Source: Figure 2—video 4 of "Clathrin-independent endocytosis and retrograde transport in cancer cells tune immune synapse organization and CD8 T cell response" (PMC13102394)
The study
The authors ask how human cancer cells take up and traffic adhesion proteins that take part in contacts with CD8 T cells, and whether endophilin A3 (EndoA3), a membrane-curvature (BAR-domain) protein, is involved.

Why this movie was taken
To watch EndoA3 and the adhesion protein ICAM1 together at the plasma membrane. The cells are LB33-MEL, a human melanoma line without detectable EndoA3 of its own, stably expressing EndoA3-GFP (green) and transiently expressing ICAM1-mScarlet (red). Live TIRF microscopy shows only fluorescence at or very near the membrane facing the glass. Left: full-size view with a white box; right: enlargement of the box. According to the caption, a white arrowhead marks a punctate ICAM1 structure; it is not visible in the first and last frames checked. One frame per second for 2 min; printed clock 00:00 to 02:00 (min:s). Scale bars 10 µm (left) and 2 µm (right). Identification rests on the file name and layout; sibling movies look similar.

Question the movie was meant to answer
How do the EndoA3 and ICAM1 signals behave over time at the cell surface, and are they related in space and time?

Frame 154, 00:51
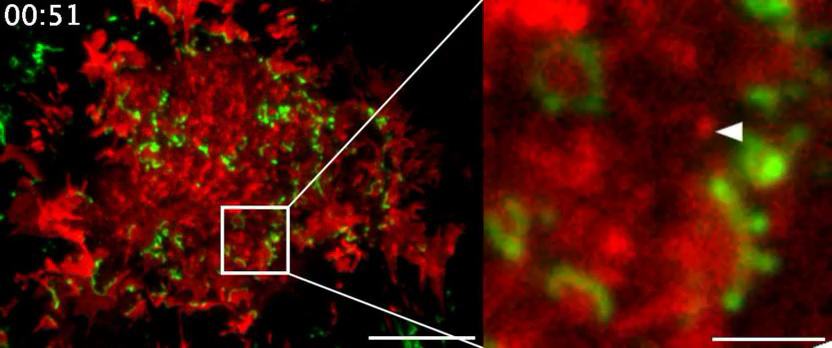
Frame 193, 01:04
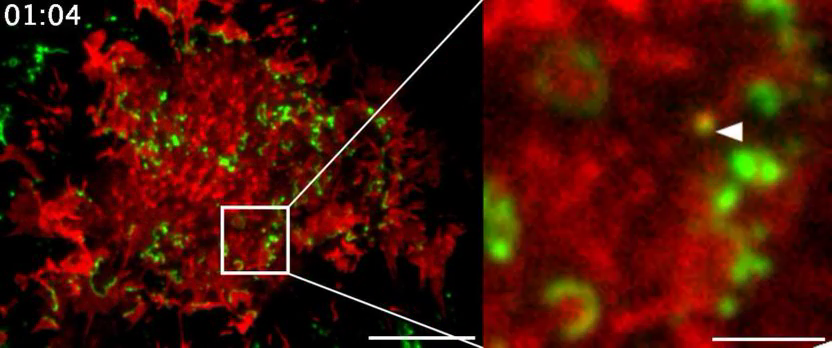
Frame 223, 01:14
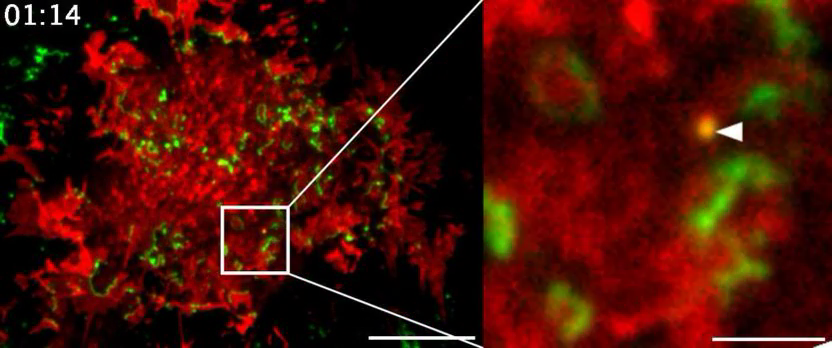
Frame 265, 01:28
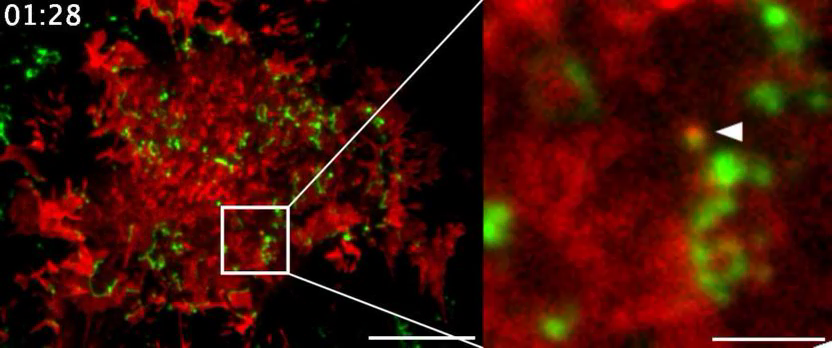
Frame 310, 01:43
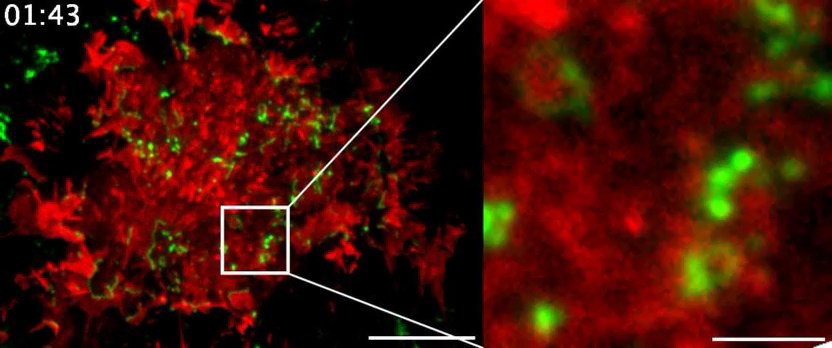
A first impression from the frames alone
EndoA3 joins an existing ICAM1 spot late and leaves before ICAM1 disappears. Seen: compact ICAM1 is present from 00:50 without obvious EndoA3. EndoA3 becomes clear at 00:57, declines from about 01:20 and is only a residue from 01:36. ICAM1 stays compact until 01:40 and is lost within one second. Inference: EndoA3 may act on a patch or carrier that already holds ICAM1 and come off before departure, rather than start the cluster. The background gives no order of arrival, and a sibling movie in the notes shows a different order of loss, so the sequence may vary between carriers. This is one event, and scission is not seen.

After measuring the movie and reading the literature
One cargo spot gains, then sheds, EndoA3
At one spot in one melanoma cell, the adhesion protein ICAM1 appears about seven seconds before the membrane-curving protein EndoA3, and EndoA3 has mostly faded about five seconds before ICAM1 vanishes; the early fading was not seen in the two comparable movies (0 of 2), so it is not a rule.

Scission was not measured and cannot be from this movie, and early loss of EndoA3 did not repeat in either sibling punctum movie (0 of 2). What stands is the order of events at one spot.

ICAM1 is an adhesion protein that cancer cells show to T cells; EndoA3 is a membrane-curving protein proposed to drive its uptake. At the marked spot ICAM1 appears within one second at 50 s. EndoA3 stays near background for seven seconds (about 3% of plateau, possibly colour bleed), then rises abruptly at 57 s. EndoA3 falls from about 116 (65–78 s) to 23 (96–100 s), while ICAM1 goes from 122 to 90 and then vanishes between 100 and 101 s. The full-size panel agrees. Bleaching, drift and compression do not explain it. EndoA3 is mostly, not wholly, gone before ICAM1.

Is it general? In this cell, 15 of 61 clean transient ICAM1 spots had EndoA3 (4.8 expected at offset positions). EndoA3 started at least 2 s later in 11 of 15 and earlier in 2 (median lag 4 s, p=0.02). Starting from EndoA3 spots instead, there was no significant order: ICAM1 earlier in 9 of 17, later in 6. For loss, EndoA3 ended at least 2 s later in 7 of 15 and earlier in 2 (p=0.18); in the other survey ICAM1 ended later in 9 of 17 and earlier in 5 (p=0.42). So arrival order is suggestive in one survey, and departure has no fixed order. In videos 3 and 7 ICAM1 goes first and EndoA3 persists for tens of seconds; in video 7 faint EndoA3 even precedes ICAM1 by a second.

The paper reports EndoA3 recruitment to ICAM1 puncta, and its Figure 2B kymograph of this spot shows the lag. Its caption says both signals disappear simultaneously; tracking here, and the kymographs of the other two examples, do not fit that.

Inferred, about 45%: EndoA3 acts on an existing ICAM1 structure and is shed around scission, as N-BAR proteins are in clathrin uptake (PMC3062526). The main rival, about 33%, is an internal carrier visiting the membrane: it arrives in one second, moves, and an ICAM1-only flash occurred there earlier. Aligning many events from several cells, with a scission or acid-quench readout at low EndoA3 levels, would decide.

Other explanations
1. Not uptake: an ICAM1 endosome or exocytic carrier visits or docks, carries EndoA3 temporarily, then departs or fuses (about 33%). For: one-second onset, mobility, an earlier ICAM1-only flash at the same site; a review reports EndoA proteins on endosomes. Fusion: after loss the site keeps red of +18 to +41 at 101–106 s, without a clean expanding ring; this neither shows nor excludes fusion.

2. The structure aborts or flattens, EndoA3 comes off, and ICAM1 disperses or moves away (about 14%). Not testable here.

3. Chance overlap of an EndoA3 punctum from the neighbouring chain (about 5%). Against: prolonged co-movement, and more EndoA3-positive ICAM1 events than at offset positions (15 against 4.8 expected).

4. Display, compression, bleaching or focus (about 3%). Against: two renderings agree, other EndoA3 does not dim, weak green is detectable. Green chroma bleeds into the local ring, so small values are unreliable.

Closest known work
Nearest: PMC3062526 (Taylor 2011; opened in passages). Endophilin2 and other N-BAR proteins arrive shortly before scission and are rapidly discarded after it. Same: late arrival, early loss. Differs: clathrin pathway, A2 isoform, scission measured, about 1,000 events per protein. Left as new: one EndoA3/ICAM1 example with this order, without scission.

PMC13102394 (source; opened in passages): same spot and recruitment order; states simultaneous loss.

PMC7081352 (Renard 2020; opened in passages): EndoA3 lasts longer at sites of CD166 clustering; galectin-8-coated particles recruit EndoA3 within 60 s. Passages read give no order of loss.

PMC3323523 (opened in passages): endophilin2 bursts near scission; clathrin pathway.

PMC5663480 (opened in passages): excess endophilin delays fission; a caution for overexpressed EndoA3.

PMC12457278 (review; opened in passages): PSTPIP1 precedes EndoA3 in L1CAM uptake; EndoA2 in FEME forms patches before cargo, the opposite order. The L1CAM primary paper was not found in the search and not read.

PMC7725609 (search abstract only): endophilin-A2 recruited to recently formed intracellular vacuoles.

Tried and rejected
- First full-panel mapping used a wrong box coordinate and hit the drawn box line; corrected in a check. A first survey run crashed.
- First survey: 14 events, 2.75 expected, EndoA3 later by 2 s or more in 11. It required EndoA3 to rise after ICAM1, so it was biased on order; replaced by an order-neutral and an EndoA3-triggered survey, of which the second showed no significant order.
- Search for a spreading ICAM1 ring at loss: inconclusive.
- Video 2 as an independent repeat: rejected, same cell and time (correlation up to 0.95).
- Fixed-line kymograph as evidence on loss order: rejected because the spot drifts towards the end of the line.
- Videos 1, 5 and 6 not opened: captions describe larger patches, not puncta.

